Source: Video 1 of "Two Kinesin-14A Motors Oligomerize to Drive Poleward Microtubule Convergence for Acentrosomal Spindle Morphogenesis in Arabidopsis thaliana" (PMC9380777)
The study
Plant cells build spindles without centrosomes. The authors tag two related minus end-directed microtubule motors, ATK1 and ATK5, with GFP, film them in dividing cells, and test what they do in shaping the spindle and its poles.

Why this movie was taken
It is part of the basic description of ATK1 in living mitotic cells without osmotic stress. Root cells of young seedlings mounted in water are imaged by confocal microscopy. ATK1-GFP is expressed from its own promoter in the atk1-1 mutant, where it restores function. Two panels show the same field: left, ATK1-GFP (green); right, mCherry-TUB6, a beta-tubulin that marks all microtubule arrays (magenta, labelled mCherry-TUB). The clock is in min:sec and runs from 00:00 to 22:30, about 30 s per frame over 46 frames. A scale bar is drawn; it is 5 µm in the matching figure, and its length is not stated for the movie itself.

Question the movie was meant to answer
Where is ATK1 in the cell during division, and how does its distribution compare with that of microtubules over time?

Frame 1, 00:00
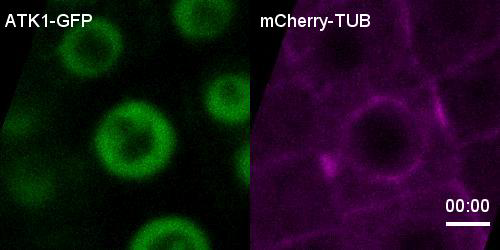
This root-tip cell is preparing to divide, with its ATK1 held inside the nucleus and most of its microtubules outside. Plant cells lack centrosomes, so microtubules nucleated around the nucleus must be sorted into two poles by motors. Kinesin-14s such as ATK1 walk toward minus ends and, in other work, can crosslink and slide microtubules, which would help gather minus ends into poles. Because ATK1-GFP restores function in atk1-1, its location should reflect that of the working motor, and mCherry-TUB6 shows which microtubules are available to it.

The central cell appears to be in prophase. Tubulin is concentrated at two cortical sites on opposite sides of the nucleus, most likely a preprophase band cut in cross-section, which marks the future division plane. Tubulin also lines the nuclear surface, more strongly on the two faces away from the band, probably the beginnings of the polar caps of a prospindle. The envelope still seems intact, since tubulin is excluded from the nucleus while ATK1 fills the nucleoplasm around a dimmer centre, probably the nucleolus. ATK1 is not detectably enriched on the band. Neighbouring nuclei also hold ATK1, so nuclear storage is not special to this cell. The test is where ATK1 goes once the envelope opens.

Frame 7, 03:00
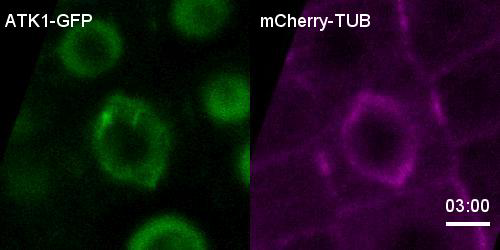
The cell has just begun nuclear envelope breakdown, giving ATK1 access to the microtubules. Up to 02:30 the motor stays nucleoplasmic while tubulin thickens into two caps over the pole-facing sides of the nucleus. Then, within one 30 s step, ATK1's diffuse nuclear signal drops, bright streaks appear at the nuclear edge and just inside it, and its outline becomes pointed where the lower tubulin cap is sharpest. Neighbouring nuclei keep their ATK1, so bleaching does not explain the drop; the stored motor is probably dispersing and binding microtubules.

Tubulin now reaches further inward, though the centre remains poor in both proteins, probably because chromosomes or nucleolar remnants still occupy it. The brightest ATK1 streak lies on the flank, without an equally bright tubulin bundle, so motor binding is uneven and not yet strictly polar. Because the caps formed before detectable ATK1 binding, the initial bipolarity probably does not require much of it there. The preprophase band is fading but persists.

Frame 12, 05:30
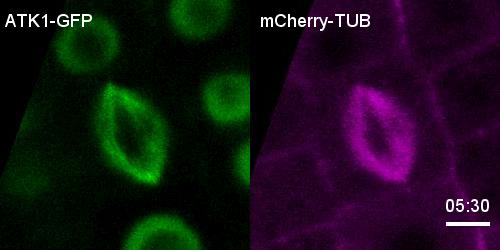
The cell is turning its prophase caps into a bipolar spindle, with ATK1 now bound along the microtubules rather than stored. By 04:00 ATK1 traces both flanks and fine fibres crossing the former nuclear interior, so microtubules have entered that space. Tubulin brightens strongly through 05:00 as polymer builds up around the chromosomes, probably the dark centre that persists. The early ATK1 flank streak gains a matching tubulin bundle by 03:30–04:00, so that first uneven binding probably marked a growing or coalescing bundle.

Both ends sharpen and the array narrows into a lens by 05:30, as expected if minus end-directed crosslinkers zip microtubules together at the poles, though this movie alone cannot assign that job to ATK1. ATK1 is still not a pole-only protein: it lines the whole spindle, with modest enrichment at the tips. The preprophase band has almost gone, yet the spindle axis stays roughly perpendicular to the plane it marked.

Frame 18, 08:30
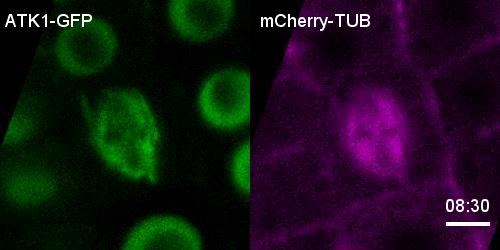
The cell is turning its hollow, lens-shaped array into a filled spindle, probably in prometaphase, as microtubules grow and are bundled among the chromosomes. At 06:00 both proteins mark a bundle running through the spindle interior; from 07:00 the central gap shrinks, and by 08:00 fibres cross most of it. By 08:30 tubulin forms thick interior bundles separated by dim gaps, perhaps kinetochore fibres between chromosomes, though neither is labelled. Neighbouring nuclei change in focus around 08:30, so a shifted optical section may contribute to the filling.

Pole focusing proves reversible and unequal, and ATK1 is unequal with it. The upper end broadens from about 07:00 and is frayed by 08:00, while the lower stays more pointed and holds more ATK1: at 07:30 ATK1 relative to tubulin is about 1.6 times the spindle average at the lower tip, 1.2 at the upper, and below average at the equator. That fits a minus-end crosslinker holding the sharper pole together, but it is only a correlation; each pole probably depends on a changing balance of crosslinking, sliding and microtubule turnover. ATK1 still lines the whole spindle; at 08:30 it also marks a thin fibre splaying from the upper flank, where tubulin is faint, suggesting strong motor loading on few microtubules.

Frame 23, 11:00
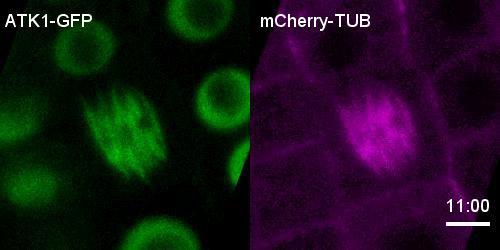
The spindle is shortening and reorganising into a barrel of roughly parallel fibres, probably in late prometaphase or near metaphase. Between 08:30 and 10:00 it loses more than a tenth of its pole-to-pole length, and the uneven interior bundles align with the long axis; at 11:00 ATK1 and tubulin mark many side-by-side fibres. This would fit kinetochore fibres maturing as chromosomes line up, but without a chromosome marker neither can be confirmed. In other work ATK1 and ATK5 are credited with inward forces that shorten the spindle as well as focus it (PMC5827730), so the shortening may be partly theirs, though a shifted optical section could add to it.

The lower pole, narrower until about 09:30, now broadens too, so both ends finish as rows of separate tips. ATK1 therefore seems compatible with bundling microtubules locally into small minus-end clusters without drawing them all to one point; that role is inferred, not tested here. It stays along the fibres, but is still richer than tubulin at both ends and poorer at the equator, so a mild polar bias survives the loss of pole focus.

The splayed upper-flank fibre persists to 10:00, then appears incorporated into the spindle edge as tubulin fills that corner. No separation into two half-spindles is visible, so there is no sign of anaphase yet.

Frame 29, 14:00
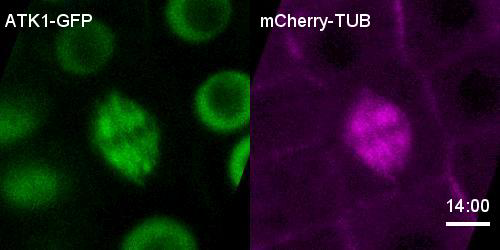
The spindle has reorganised into two mirror-image halves, probably reaching metaphase. From about 13:00 a dim zone shows between the halves, and by 14:00 it crosses the spindle as a narrow band, roughly perpendicular to the long axis, in both ATK1 and tubulin. Aligned chromosomes excluding microtubules would explain it, with kinetochore fibres ending on either side, though early anaphase is possible. The halves have not clearly moved apart and the spindle has not lengthened.

The poles refocus at the same time. At 11:30 the lower end is split by a deep notch between bundles; this closes by about 12:30, the array narrows, and both ends taper by 14:00. The barrel was therefore a passing state. Minus end-directed crosslinking could draw the bundle tips together again, but ATK1's part is not tested here.

ATK1 fills both half-spindles without a bright polar cap, yet it does not simply copy tubulin. It dims at the equator earlier and more deeply, by about a third at 12:30 when tubulin dips by only a tenth, and relative to tubulin it is about one and a half times as abundant at the tips as at the equator. This suggests retention toward minus ends, or weaker binding near plus ends, before any chromosome separation.

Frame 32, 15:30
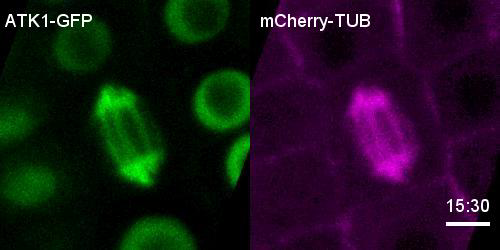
The cell has entered anaphase: the half-spindles retract into two polar caps joined by thinner interzone bundles. At 14:30 the equator is still a narrow dim zone, so 14:00 was probably metaphase. By 15:00 the halves have parted, and by 15:30 compact caps flank a long interzone. Two movements share the work in this first minute: the spindle lengthens by about a fifth to a quarter as the poles move apart (anaphase B), while each polar bundle shortens by about a fifth, as expected for shortening kinetochore fibres (anaphase A). Each accounts for roughly half of the new gap, and the unlabelled chromosomes are probably carried by both.

ATK1 now concentrates strongly at both poles, forming its first bright caps. Much of this is microtubules gathering there, since tubulin forms caps too. Relative to tubulin, ATK1 is about 1.7 to 1.8 times as abundant in the caps as in the interzone, only slightly more than its earlier bias in the metaphase spindle, so anaphase seems mainly to expose and compact an existing preference. Minus-end walking could maintain it, and interzone microtubules, with plus ends probably overlapping there, may retain less. ATK1 still faintly marks those bundles. Both caps remain broad, so polar ATK1 does not mean a single focused point.

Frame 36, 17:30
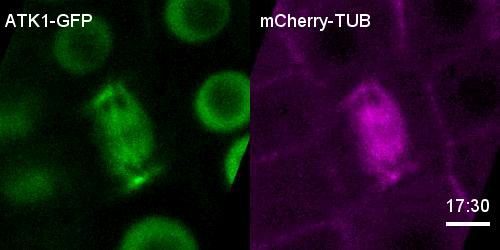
The cell is passing from late anaphase towards telophase, dismantling its polar fibres while building up microtubules between the separating chromosome sets. The ATK1-rich caps thin steadily from 16:00 and by 17:30 are narrow strips lying across each pole, as expected if kinetochore fibres have shortened almost completely. Small dark pockets just inside the strips, clearest at the upper pole from 17:00, probably mark the unlabelled chromosomes. Pole-to-pole length barely changes, so pole separation has stopped and fibre shortening now does the remaining work.

Meanwhile tubulin fills the interzone, and by 17:30 it is brighter there than at the poles. New nucleation and growth probably begin the phragmoplast, the array that builds the cell plate. It already looks two-sided: both proteins dim broadly across its middle, ATK1 more than tubulin, though no narrow midline gap stands out yet.

ATK1 joins these interzone microtubules, yet its brightest signal stays on the lower polar strip, where tubulin is modest. This strengthens the case for preferential retention near minus ends. The strips splay beyond the spindle's flanks, so retained ATK1 does not keep the poles focused. It has not visibly refilled daughter nuclei.

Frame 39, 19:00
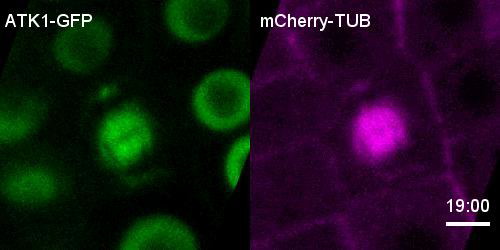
The cell has converted its interzone microtubules into an early phragmoplast, the array that guides vesicles to the new cell plate. Between 17:30 and 19:00 the array shortens along the division axis into a compact, nearly round body with little widening, while tubulin brightens in it. Probably microtubules are lost from the distal, chromosome-facing ends as new short ones form near the midline.

ATK1 brightens in this array as the polar strips dissolve: the lower one fades to a trace and the upper shrinks to a small spot, with tubulin faint at both. Polar retention was therefore temporary, lasting about as long as the polar microtubules. The transfer may not be complete, because ATK1 summed over the cell falls by about a sixth while tubulin falls by only about a twentieth; some motor may be released, degraded or out of the section. The dark spaces beyond the phragmoplast probably hold the daughter chromosomes, still without nuclear ATK1.

A thin ATK1-poor line, faint at 18:00, crosses the midline clearly by 19:00, about a fifth dimmer than the flanking halves, where tubulin dips by only about a twentieth. Phragmoplast plus ends interdigitate at the midline in other work (PMC11074315), so a minus end-directed motor would be expected to thin out there while microtubules do not. Yet ATK1 does not collect at the distal edges.

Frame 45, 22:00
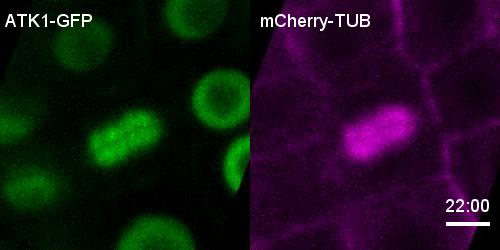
The cell is expanding its phragmoplast outward, so the cell plate can be extended toward the side walls. From 19:00 to 22:00 the nearly round array steadily flattens into a disc seen edge-on, about 40% wider and clearly shorter along the division axis, with its rim still short of the walls. Its plane lies within a few degrees of the line joining the two preprophase band sites and almost on it, so the cell is dividing where the band had marked, long after the band itself disappeared. Microtubules are probably lost from the distal ends while new ones nucleate at the rim. Tubulin dims in the middle and a slight waist appears from 21:00, perhaps the first central disassembly, though the array has not become a ring.

ATK1 spreads with the disc, and its last polar traces vanish by about 21:00. Its midline gap persists, becoming shallower by 22:00, while tubulin dips there by only a few percent even after it has dimmed. This supports ATK1 thinning out in the plus-end zone. Such avoidance is not automatic for the family, since its relative ATK5 gathers at plus ends (PMC5827730). ATK1 nevertheless fills each half without distal enrichment, so minus-end motility alone does not set its pattern. The daughter nuclei remain without detectable ATK1, unlike their neighbours.

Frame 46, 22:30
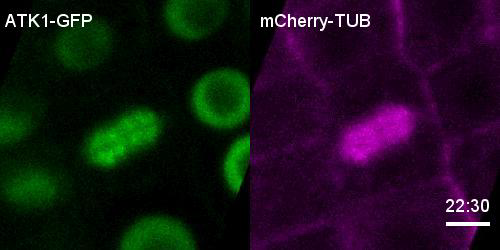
The phragmoplast continues its outward growth at an undiminished pace, adding roughly another twentieth to its width in this last 30 s, about as much as in each preceding step. It is still short of the side walls. The waist persists in tubulin, with two lobes joined by a slightly thinner, dimmer middle, which would fit early central disassembly. It does not clearly deepen in this one step, however, and the array has not yet opened into a ring.

ATK1 follows the same two-lobed shape, so it probably stays bound to whatever phragmoplast microtubules remain. Its midline gap is shallower than at first but can still be traced along most of the plate, with no comparable dip in tubulin, and neither distal edge is enriched. The daughter nuclei still lack detectable ATK1 while neighbouring nuclei hold it, so the movie ends before any nuclear reimport.

Across this division, ATK1 moves from nuclear storage to the whole spindle, where it becomes mildly biased toward the poles before metaphase, forms bright polar caps in anaphase, then joins the phragmoplast. It largely follows microtubules, with a bias away from plus-end zones; its mechanical role needs the mutant to test.

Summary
This root cell builds a bipolar spindle without centrosomes, then reuses microtubules to build a phragmoplast. At 00:00 ATK1 is stored in the nucleus while tubulin marks the nuclear surface and probably a preprophase band; polar caps thicken by 02:30. Nuclear envelope breakdown at about 03:00 gives ATK1 access to microtubules, and by 05:30 it decorates a lens-shaped spindle. The interior fills by 08:30, the spindle shortens and broadens into a barrel by 11:00, then its poles taper again by 14:00, when a dim equator probably marks aligned chromosomes. Anaphase begins between 14:30 and 15:00. In the first minute pole separation and shortening of the polar fibres contribute about equally; the ATK1-rich caps of 15:30 then thin to strips by 17:30 with little further elongation, while tubulin builds up between the separating halves. A compact early phragmoplast is present by 19:00, and it widens into a disc by 22:30, in the plane the band had marked and still short of the side walls. Minus end-directed crosslinking by ATK1 could help gather microtubules at the poles, but this movie does not test that function.

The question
The movie answers clearly for this one cell and optical section. ATK1 is nuclear and separate from most microtubules in prophase (00:00–02:30), binds them at envelope breakdown (03:00), and lines the whole spindle through prometaphase and probable metaphase (05:30–14:00). It is not a plain copy of tubulin there: relative to tubulin it becomes richer at the tips than at the equator from about 05:30, by roughly 1.3 to 2 times, and keeps that bias. In anaphase (15:30–17:30) it forms bright polar caps, partly because tubulin gathers there too, while tubulin is relatively stronger in the interzone. It then fills both phragmoplast halves, with a midline gap about a fifth deep at 19:00, where tubulin dips by only about a twentieth; the gap is shallower but still present at 22:30. ATK1 is not detectably enriched on the preprophase band. The ratios are relative, and the movie ends before nuclear reimport, so the return to interphase remains unanswered.

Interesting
First, pole focus is reversible: ends sharp at 05:30 fray by 08:00–11:00 and taper again by 14:00, with ATK1 present throughout. At 07:30 the pole that stays sharper holds more ATK1 per tubulin, yet a mild polar bias survives in the unfocused barrel. Pole shape may reflect a changing balance of crosslinking, sliding and turnover. Confidence is moderate, because focus could shift; volumetric imaging of complemented and atk1-1 cells would test it.

Second, ATK1 thins out at the phragmoplast midline yet does not gather at distal edges. Its minus-end motility may be offset by rapid unbinding or microtubule turnover. I am fairly confident of the gap, less of its cause; FRAP, a plus-end marker and a motor-dead ATK1 would help.

Third, daughter nuclei lack detectable ATK1 at 22:30, although neighbours hold it. Phragmoplast binding, delayed import, an unfinished envelope or partial loss of the protein could explain this. Confidence in the absence is moderate, limited by focus; longer filming with envelope and nuclear-import markers, plus ATK1 with a mutated localisation signal, could separate these.

